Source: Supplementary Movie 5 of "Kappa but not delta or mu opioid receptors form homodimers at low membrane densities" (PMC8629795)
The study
The authors use live-cell fluorescence imaging to ask whether the δ, κ and µ opioid receptors exist as single molecules or pairs in the plasma membrane, and at what membrane densities.

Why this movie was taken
It is one of a set of PhotoGate movies of the three receptors and a monomeric control. A living CHO cell with a high receptor density co-expresses one opioid receptor in two versions: receptor-GFP (green) and SNAP-tagged receptor labelled with the dye DY-549P1 (red). The caption does not name the receptor; from the order in the text it is probably κ. Before filming, a 10–15 µm circle of membrane was bleached, unbleached molecules were left to diffuse in for 5–20 s, and bleached rings limited their number. Only this central area is illuminated, by total internal reflection with alternating excitation. Green and red overlap appears yellow. Single merged panel; clock printed in ms, about 30 ms per frame, 30 to 1440 ms. Scale bar 2 µm.

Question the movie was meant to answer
How do the green and red spots move, and how often and for how long do they overlap?

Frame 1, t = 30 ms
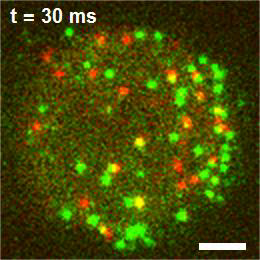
Opioid receptors are seven-helix G protein-coupled receptors that drift laterally in the plasma membrane, bind opioid peptides outside and activate Gi/o proteins inside. Whether they work alone or in pairs matters because a partner could alter ligand binding, G protein coupling or trafficking. This CHO cell makes one receptor, probably κ, in two versions, so a lasting dimer with one of each label should carry GFP and DY-549P1 along the same path. Pairs sharing one label would not show up as overlap.

The receptors are now repopulating a patch of membrane whose earlier fluorophores were bleached; dark receptors presumably remain among them, so the visible spots undercount the true density. Dozens of separate GFP and DY-549P1 spots are resolved, with GFP crowded along one flank and the lower edge and the centre sparser, as expected if unbleached receptors diffuse in from outside. A large GFP patch at the lower edge probably holds several unresolved molecules.

Several spots carry both labels: a few coincide closely, including one near the centre, while others only partly overlap. Spots about 0.3 µm wide at half height, far larger than a receptor, can overlap without binding. Only shared movement over successive frames can separate dimers from chance encounters.

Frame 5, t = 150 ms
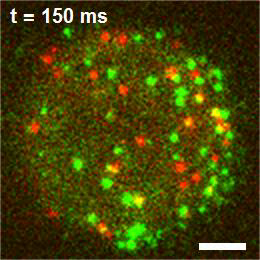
The receptors are mostly drifting slowly, and overlaps between labels are already ending at different times. Many spots, including isolated DY-549P1 receptors in the upper interior, shift only about a tenth of a micrometre in 120 ms. Membrane crowding and cortical-actin barriers may slow them, but the movie shows neither.

The central spot carries both labels through 90 ms, then from 120 ms only DY-549P1 remains at nearly the same place. That could be dissociation, but GFP bleaching or blinking would look the same. A weak GFP spot about 0.4 µm away at 60–90 and 150 ms is a nearer candidate for any exchange than the brighter one nearly a micrometre away at 150 ms, which would need unusually fast movement to be the lost partner. Along the upper right flank, a pair coincides closely at 90–120 ms and is offset again by 150 ms with both labels still visible, so here separation or chance passage is likelier than bleaching. Above the lower GFP patch, another pair stays together throughout, with a second GFP receptor about 0.4–0.5 µm beside it; this is consistent with a dimer, though its small displacement makes shared motion a weak test.

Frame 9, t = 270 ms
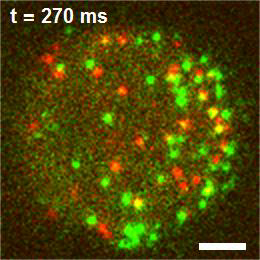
Receptors are both meeting briefly and staying together. The central DY-549P1 receptor, which had lost its GFP partner by 120 ms, overlaps GFP again from 180 to 240 ms, then at 270 ms has only a faint GFP trace beside it. Permanent bleaching of the only GFP partner therefore no longer explains the earlier loss. The same partner may have blinked or unbound and rebound, or a second GFP receptor may have passed by; the lateral offset at 210–240 ms fits loose proximity at least as well as a tight complex.

In contrast, the pair above the lower GFP patch and two on the right flank stay closely overlapped throughout, as longer-lived dimers would, but each moves only about 0.1 µm, so confinement of neighbours remains possible.

Fluorophore loss also shortens apparent pairing: an isolated GFP receptor in the upper interior vanishes between 210 and 240 ms, with no nearby spot to account for it, probably by bleaching or blinking.

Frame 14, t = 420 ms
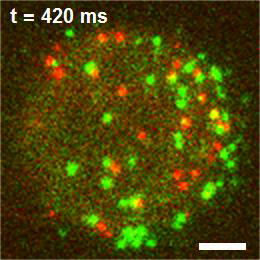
One apparently durable overlap has now been interrupted, and lost fluorescence explains it better than separation. Above the lower GFP patch, GFP and DY-549P1 coincide through 330 ms. At 360 ms the GFP on the DY-549P1 receptor drops out within one frame, while the second GFP receptor that has sat beside the pair since the start stays about 0.45 µm away. By 390–420 ms weaker GFP is back at the DY-549P1 receptor. A blink, or the loss of one of several GFPs, fits this; a partner that left while dark cannot be excluded.

Both long-followed right-flank pairs remain overlapped. Just below them, a GFP and a DY-549P1 receptor coincide through 300 ms, but by 420 ms DY-549P1 lies about a third of a micrometre farther out with both labels still visible, so movement and not bleaching ended that overlap. At the upper left, a DY-549P1 receptor loses its GFP companion at 360 ms; GFP then appears nearer an adjacent DY-549P1 receptor, suggesting either a change of neighbour or a different molecule.

Three DY-549P1 receptors in the lower right interior stay roughly half a micrometre apart throughout, showing that slow movement alone can preserve proximity without pairing.

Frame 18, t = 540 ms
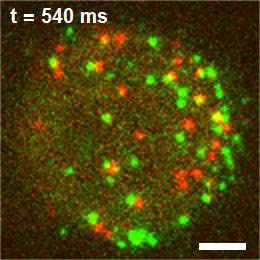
Receptors here are meeting and parting within tens of milliseconds. The clearest case lies in the upper left interior: GFP and DY-549P1 receptors start offset at 420 ms, coincide closely by 480 ms, then stand side by side by 540 ms, about a third of a micrometre apart. Both labels stay visible, so bleaching did not end this overlap; it fits a chance passage or a very short-lived dimer, which these spots cannot distinguish.

Above the lower GFP patch, the DY-549P1 receptor keeps only weak GFP through 510 ms and almost none at 540 ms, while the bright GFP neighbour stays about a third of a micrometre away. Its original partner therefore looks dimmed in place, with no sign of one moving off. On the right flank, both long-followed pairs still coincide, as they have in every frame so far. Both have moved little, so neither yet proves binding.

An isolated interior GFP receptor almost disappears at 480 ms and returns in place by 510 ms, probably a blink. That strengthens blinking as an explanation for some earlier brief losses of overlap.

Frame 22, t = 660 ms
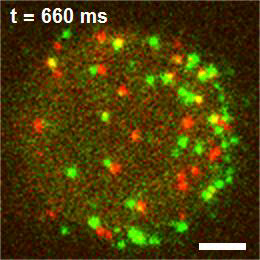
Receptors keep changing neighbours while a few pairs persist. At the upper edge, the left of two DY-549P1 receptors carries GFP at 540 ms; by 600 ms GFP is appearing on its partner about 0.6 µm away, and at 630–660 ms it coincides there while the first is nearly bare. One GFP receptor may have crossed over, or one bleached as another arrived.

The two right-flank pairs remain overlapped, both since the first frame. The outer one shifts about 0.15 µm as a unit, modest support for a dimer, though crowded GFP nearby makes coincidence easier. Above the lower GFP patch, a weak GFP signal is still on the DY-549P1 receptor at 630 ms and only a trace at 660 ms, while the bright GFP neighbour moves from about 0.3 to 0.45 µm away. Only the neighbour is separating; the pair's own GFP is failing in place, so this overlap gives no evidence against a stable complex.

The upper left interior pair drifts slightly together while still a third of a micrometre apart, so shared drift alone does not prove binding. An isolated GFP receptor near the centre fades by 630 ms and is gone at 660 ms, probably by bleaching or blinking.

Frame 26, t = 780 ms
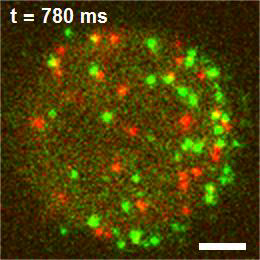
A persistent overlap can end because its fluorophore fails, with no sign of separation. On the right flank, the inner of the two long-followed pairs keeps both labels through 750 ms; at 780 ms GFP remains in place but DY-549P1 is gone, with no displaced DY-549P1 spot nearby. Dye bleaching or blinking is the likeliest cause, so this overlap of about 750 ms gives only a minimum lifetime. Since 450 ms its two labels had also travelled about 0.3 µm together, better support for a dimer than coincidence alone. The outer pair, beside crowded GFP receptors, still coincides.

At the upper edge, both DY-549P1 receptors carry some GFP at 720 ms, then by 780 ms the left carries it and the right is nearly bare. This weakens the earlier idea of one GFP receptor crossing over: at least two were probably involved, with fluorescence fluctuating.

Above the lower GFP patch, the DY-549P1 receptor is left without its GFP; the neighbouring GFP receptor drifts to about 0.65 µm away. Meanwhile, a GFP receptor appears at 720 ms in the lower interior and persists, probably a blink recovery or a fast arrival.

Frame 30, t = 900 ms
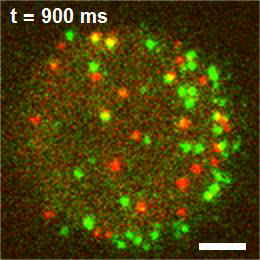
Receptors that look unpaired can be carrying a second label that is mostly dim. Near the centre, a GFP receptor shows clear DY-549P1 from 840 to 900 ms although no nearby DY-549P1 receptor moves in. Weak DY-549P1 had already flickered on the same receptor several times, for example at 360, 510 and 660 ms, so recovery of a partner's dye is likelier than a fast arrival between exposures.

At the upper edge, both DY-549P1 receptors coincide with GFP by 870–900 ms, about 0.65 µm apart, confirming that at least two GFP receptors are present there. At the upper left, a closely overlapped pair loses most of its GFP by 900 ms with no clear displaced GFP receptor, probably through bleaching or blinking.

The outer right-flank pair persists, still barely moving. Above the lower GFP patch, the DY-549P1 receptor stays without GFP, and its old GFP neighbour is about 0.75 µm away. The patch itself now resolves into at least two GFP spots, supporting the earlier guess that it held several receptors.

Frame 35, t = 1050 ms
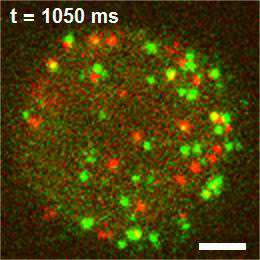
Optical overlap is reversible here for at least two reasons: fluorophores go dark and return, and receptors move relative to each other. The upper left DY-549P1 receptor regains GFP at 930 ms, first offset and then closely overlapped from 990 to 1050 ms. Its loss by 900 ms was therefore probably a blink or a brief parting, and permanent bleaching of a sole partner is unlikely. Near the centre, the receptor that had acquired DY-549P1 at 840 ms shows GFP alone by 930 ms, and GFP is then lost or very faint by 990 ms, so failing fluorescence may have cut that pairing short.

Motion explains other changes better. On the right flank, just below the long-lived outer pair, adjoining GFP and DY-549P1 receptors separate to about 0.5 µm with both labels visible. At the upper left edge, another two approach from about 0.55 to 0.3 µm. In the upper right interior, an offset pair coincides closely from 990 ms, but has yet to show shared travel. The outer pair persists, still barely moving.

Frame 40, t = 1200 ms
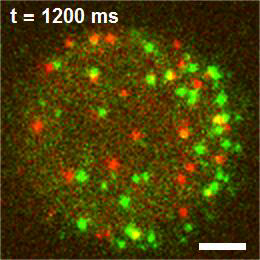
Receptors are separating, meeting again and losing fluorescence over the same 150 ms, so overlaps end by more than one route. The upper left pair, which had regained its GFP, stays close through 1080 ms, then its labels move apart to about 0.3 µm with both visible. Relative movement, not bleaching, ended that overlap. The upper left interior pair does the reverse: after hundreds of milliseconds side by side, its labels close from about 0.4 to 0.2 µm and largely overlap by 1170–1200 ms. Such repeated meetings suggest neighbours sharing a small membrane area, perhaps confined, or a weak reversible dimer.

The strongest sign of binding comes from the right interior, where a DY-549P1 receptor carrying weak, flickering GFP moves about 0.3 µm and the GFP goes with it, within about 0.1 µm whenever it is bright enough to locate.

At the upper left edge, the approaching receptors overlap by 1080 ms, but GFP drops out at 1170 ms with no displaced spot and is only faintly back at 1200 ms, probably a blink. On the lower right, two DY-549P1 receptors converge by 1110 ms and appear as one spot from 1140 ms; they may coincide, or one dye failed. Same-label encounters are thus missed by colour overlap. The outer right-flank and upper right interior pairs persist.

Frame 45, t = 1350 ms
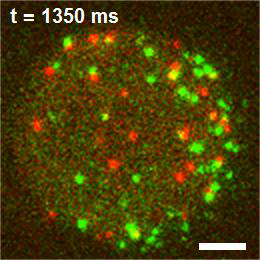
The most durable overlap followed so far has ended, apparently because its GFP failed. On the outer right flank, the pair's GFP drops out within one frame at 1230 ms, as its DY-549P1 receptor moves about 0.25 µm inward. The clear GFP receptor roughly half a micrometre away is a neighbour that was already there, and only faint GFP returns at the DY-549P1 receptor at 1260–1290 and 1350 ms. Bleaching or blinking explains this better than separation, although a dark partner could have left. Before that the two labels had coincided for about 1.2 s and drifted nearly 0.4 µm together, as a dimer would.

The upper right interior pair still overlaps, but its DY-549P1 receptor has stayed within about 0.1 µm, so shared travel has not been tested. A second DY-549P1 receptor closes from roughly 0.7 to 0.4 µm beside it. The upper left interior pair parts again to about 0.3 µm, favouring repeated encounters over stable binding.

At the upper left edge, GFP coincides strongly with its DY-549P1 neighbour again by 1230 ms, so its earlier loss was a blink and not permanent bleaching. A lower interior GFP receptor fades in place by 1320 ms, probably by bleaching or blinking.

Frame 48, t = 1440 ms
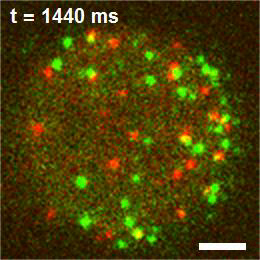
Receptors keep exchanging neighbours, while the better dimer candidates stay together. The upper right interior pair, overlapped since 990 ms, becomes offset by about a quarter of a micrometre between 1380 and 1440 ms with both labels visible, so bleaching does not explain it; brief dissociation or neighbours that never bound both fit. In the right interior, by contrast, GFP still sits on its DY-549P1 receptor, about 0.65 µm from where that receptor began.

On the lower right flank, DY-549P1 loses its GFP companion at 1410 ms and overlaps GFP again at 1440 ms, a blink or a new encounter. The upper left edge pair loses DY-549P1 by 1410 ms while GFP stays put, probably dye bleaching or blinking. The lower interior GFP receptor is bright again in place by 1380 ms, so it had blinked. The upper left interior pair closes yet again, supporting repeated meetings.

In the lower patch, a spot that has carried both labels since 930 ms keeps them as its distance from a GFP neighbour grows to about half a micrometre, modest support for a pair. Overall, roughly a quarter of DY-549P1 receptors coincide with GFP at any moment, well above the chance level, and coincident labels tend to move together. That favours real pairs, but blinking and dim labels cut the overlaps short, so overlap times are not dimer lifetimes.

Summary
Opioid receptors are membrane proteins that bind peptides outside the cell, activate Gi/o inside and move laterally, so partners can meet by diffusion. This CHO cell makes one receptor, probably κ, in GFP and DY-549P1 versions. At 30 ms unbleached receptors have re-entered the bleached patch as dozens of spots, with GFP densest along the right flank and lower edge. Over 1.4 s most move slowly, many by only a few tenths of a micrometre.

Overlaps start and stop throughout. The central one is lost by 120 ms and returns at 180–240 ms. Many long ones end by lost fluorescence. The pair above the lower GFP patch holds until 330 ms, when its GFP drops out; a GFP neighbour present from the start then drifts off. One right-flank pair loses DY-549P1 at 780 ms while GFP stays put. The outer right-flank pair coincides for about 1.2 s until its GFP fails at 1230 ms.

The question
Receptors make small, irregular movements with frequent changes of neighbour. In a typical frame about 8 of 30 clear DY-549P1 spots lie within 0.17 µm of a GFP spot, where shifting one label against the other leaves about 2. Many overlaps last from one frame to about 150 ms, but about a dozen receptors, overlapping for 0.4–1.2 s in all, account for some two thirds of the total. Coincident labels also tend to move together (displacements over 240 ms correlate at about 0.6), while neighbours 0.25–0.45 µm apart do not. The same measurement in the monomeric-control movie gives overlaps close to chance and no shared movement. So this movie supports real pairs among many single receptors.

It does not give lifetimes. The 420–540 ms frames show a brief meeting and parting with both labels visible, but the 480–510, 750–780 and 1200–1230 ms frames show label loss that would pass for separation. Same-label pairs are invisible as overlap, spots are about 0.3 µm wide at half height, and this is one cell per receptor. In other work, µ receptors were more than 95% monomers at about 1.7 per µm², with dimers lasting about 1.8 s [PMC7125027], and D2 dopamine receptor dimers last about 68 ms [PMC5913388].

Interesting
1. Some receptors remain neighbours without staying coincident. The upper left interior pair repeatedly closes and parts from 420 to 1440 ms. This could mean a shared confinement zone or weak reversible binding; I am fairly sure of the pattern, unsure of the cause. Faster two-colour tracking with actin disruption, compared with the monomeric control, would test it.

2. Some pairs look unpaired for much of the time because one label is dim. In the right interior, a DY-549P1 receptor travels about 0.65 µm over the movie and weak, flickering GFP is found on it in about 33 of 48 frames along the way. At the upper edge, the left DY-549P1 receptor and its flickering GFP shift about 0.55 µm together. I am fairly confident these are pairs or small complexes. Why the GFP is dim is unknown; membrane height, blinking or a partly bleached cluster are possible. Brighter, steadier dyes on both copies would show it.

3. The lower edge holds a dense GFP patch at 30–420 ms, with little DY-549P1, that later breaks into fewer, weaker spots, one of which carries both labels from 930 ms. It may be a receptor cluster, freshly delivered receptors lacking dye, or chance crowding thinned by bleaching. My confidence in any cause is low. A pH-sensitive receptor tag and swapped labels would distinguish them.

